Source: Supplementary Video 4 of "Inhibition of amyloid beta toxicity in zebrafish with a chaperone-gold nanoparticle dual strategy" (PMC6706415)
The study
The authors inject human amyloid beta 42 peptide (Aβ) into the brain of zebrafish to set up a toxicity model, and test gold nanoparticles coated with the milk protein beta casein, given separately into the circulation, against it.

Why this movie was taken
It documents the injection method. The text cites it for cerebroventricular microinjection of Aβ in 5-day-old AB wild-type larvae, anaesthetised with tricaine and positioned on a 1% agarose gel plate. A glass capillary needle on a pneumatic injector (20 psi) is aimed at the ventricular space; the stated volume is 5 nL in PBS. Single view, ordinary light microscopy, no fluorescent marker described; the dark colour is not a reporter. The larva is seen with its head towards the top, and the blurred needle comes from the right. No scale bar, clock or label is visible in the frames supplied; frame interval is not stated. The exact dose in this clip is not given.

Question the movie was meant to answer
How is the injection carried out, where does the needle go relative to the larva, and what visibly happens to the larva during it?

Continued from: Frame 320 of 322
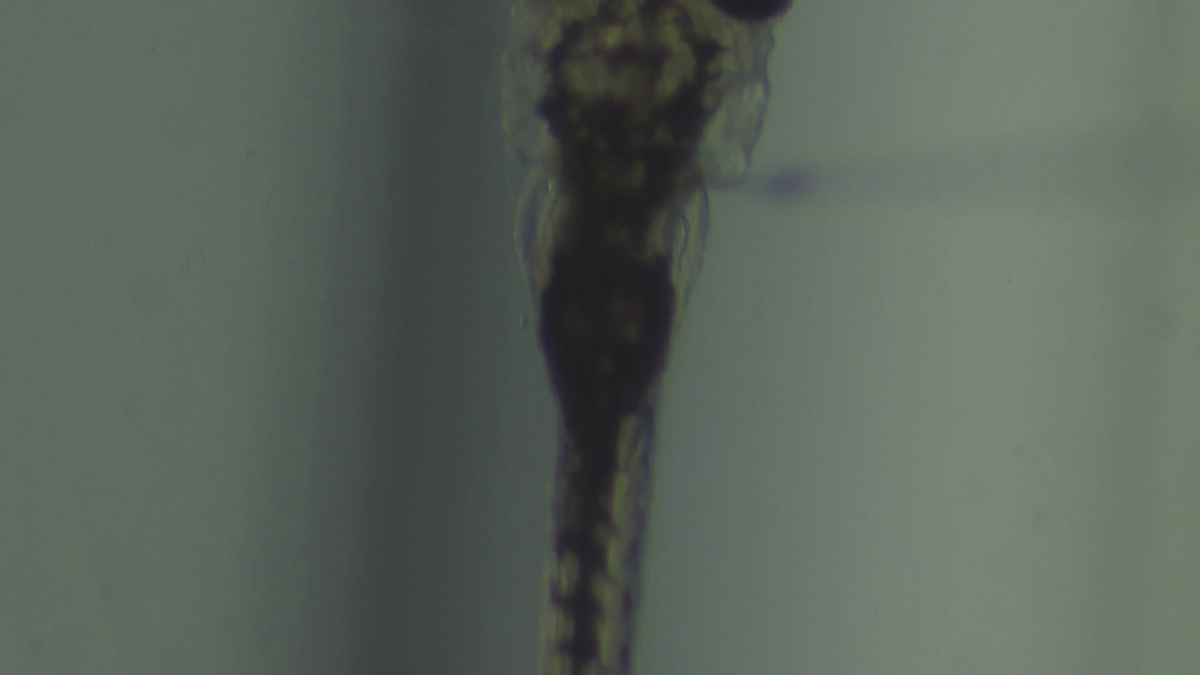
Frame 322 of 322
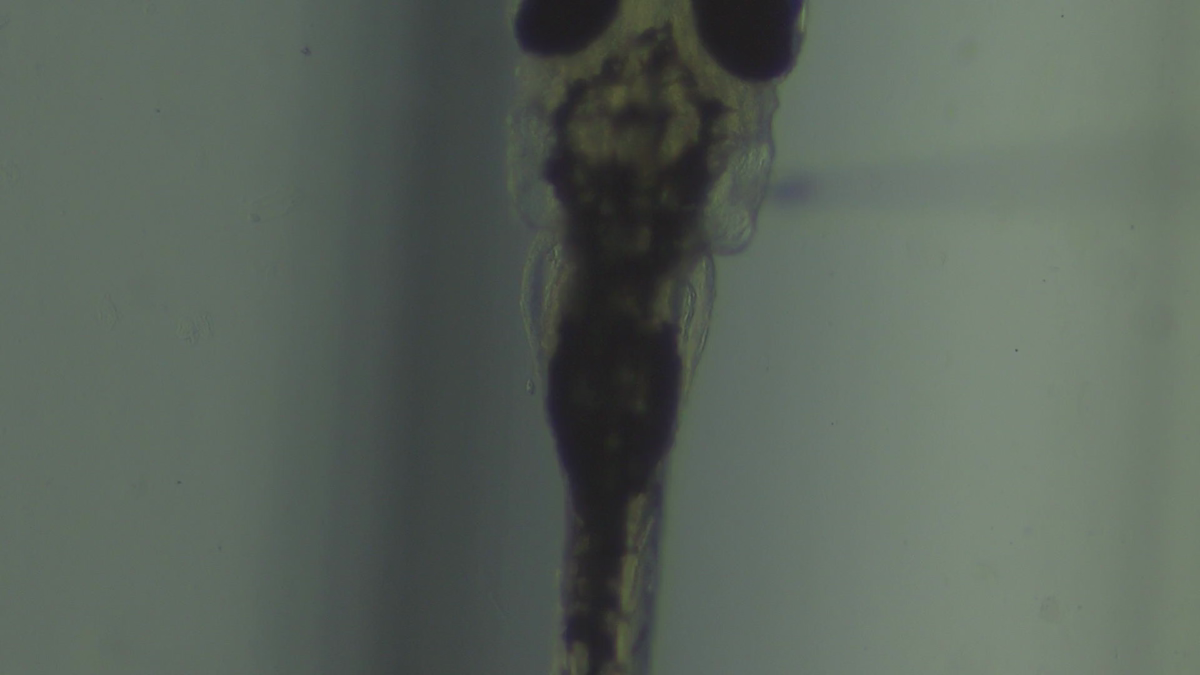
The third anaesthetised larva is being carried further tailward, bringing its hindbrain level with the needle, and the movement slows by frame 322, probably for aiming. Its eyes, pectoral fins and trunk shift together with a speck beside the left fin, without a tail beat, so passive carriage remains the best explanation.

The left eye now enters view, so its earlier absence was due to framing. The right eye lies further tailward, which the oblique body axis explains in part; a slight roll may add to it.

The needle tip appears just outside the clear opercular and ear region, still behind the level pressed in the first larva. The margin stays smooth and the melanophore pattern holds, so loading has not begun.

The movie ends before this larva is injected. Two larvae showed local loading, fine lines continuing the needle's axis, a sideways drag as the needle left and elastic recoil, all without an escape bend, consistent with tricaine anaesthesia. The lines make needle entry probable, at least in the first larva, but skin puncture, ventricular entry and Aβ release were never directly visible.

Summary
The anaesthetised larvae lie on a plate while a needle approaches each head from the side, behind the eye. Larval skin and brain act as an elastic layered tissue: they deform under load and store strain, then recoil. In larva one, contact appears at frames 55–57, and from about 84 two fine parallel lines continue the needle's axis, reaching close to the midline by 91–113. At 114 they shorten in one step and nearby melanophores spring back toward the needle. The body then rolls passively toward the needle (119–139), is dragged sideways with it while the plate stays still (140–146) and snaps back at 147. The plate brings a second, opposite-facing larva (157–180), which is touched at 201, loaded until about 240, partly recoils by 254, is dragged by about 9% of its head width at 283–285 and is released at 287–288. A third larva is being aligned when the movie ends at 322. No larva shows a C-bend or clear tail beat, as expected if tricaine blocks neuronal sodium channels; muscle itself is relatively spared at standard doses (PMC4121177). Head melanophores largely return to their pattern after each release, without lasting swelling. A small dose into cerebrospinal fluid could still have gone unseen.

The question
The movie answers this partly. It clearly shows the handling: larvae are moved in turn to a needle that stays near the same place, contacted behind the eye beside the midbrain–hindbrain region, then carried on. It also shows the larva's visible response: local distortion, passive roll, a pull toward the withdrawing needle and elastic recoil, without an escape. The needle's line suits the stated ventricular target. The parallel lines resemble those of a needle extending across a larva in the paper's Supplementary Video 5, so entry is probable in the first larva and possible in the second. Depth cannot be judged from above, and no frame directly shows puncture, ventricular entry or Aβ release; clear PBS would leave no visible trace.

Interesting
First, both heads are pulled toward the needle by about 9% of their width as it withdraws (140–146, 283–285), then spring back within a few frames, with no visible wound or leak. I am sure of the drag and recoil, unsure of the grip: a tip held in tissue or liquid bridging glass and skin. Fluorescent dextran in the injectate plus a membrane-labelled epidermis would separate these.

Second, the ringed spots that look like dimples are probably partly liquid. In larva two the head margin swings outward at contact (201), and a ring sits wholly outside the head at release (287). That a ring can lie off the tissue is clear; how much of each earlier ring was liquid is not. Side-view imaging under deeper water would test it.

Third, while pushed, both larvae show the far eye narrowing by about a tenth, probably a slight roll away from the needle; larva one's strong roll comes later, as the lines shorten. Rolling could change needle depth and so the delivered dose. The motion is clear, its consequence speculative. Quantified ventricular dye in embedded and free larvae would test it.

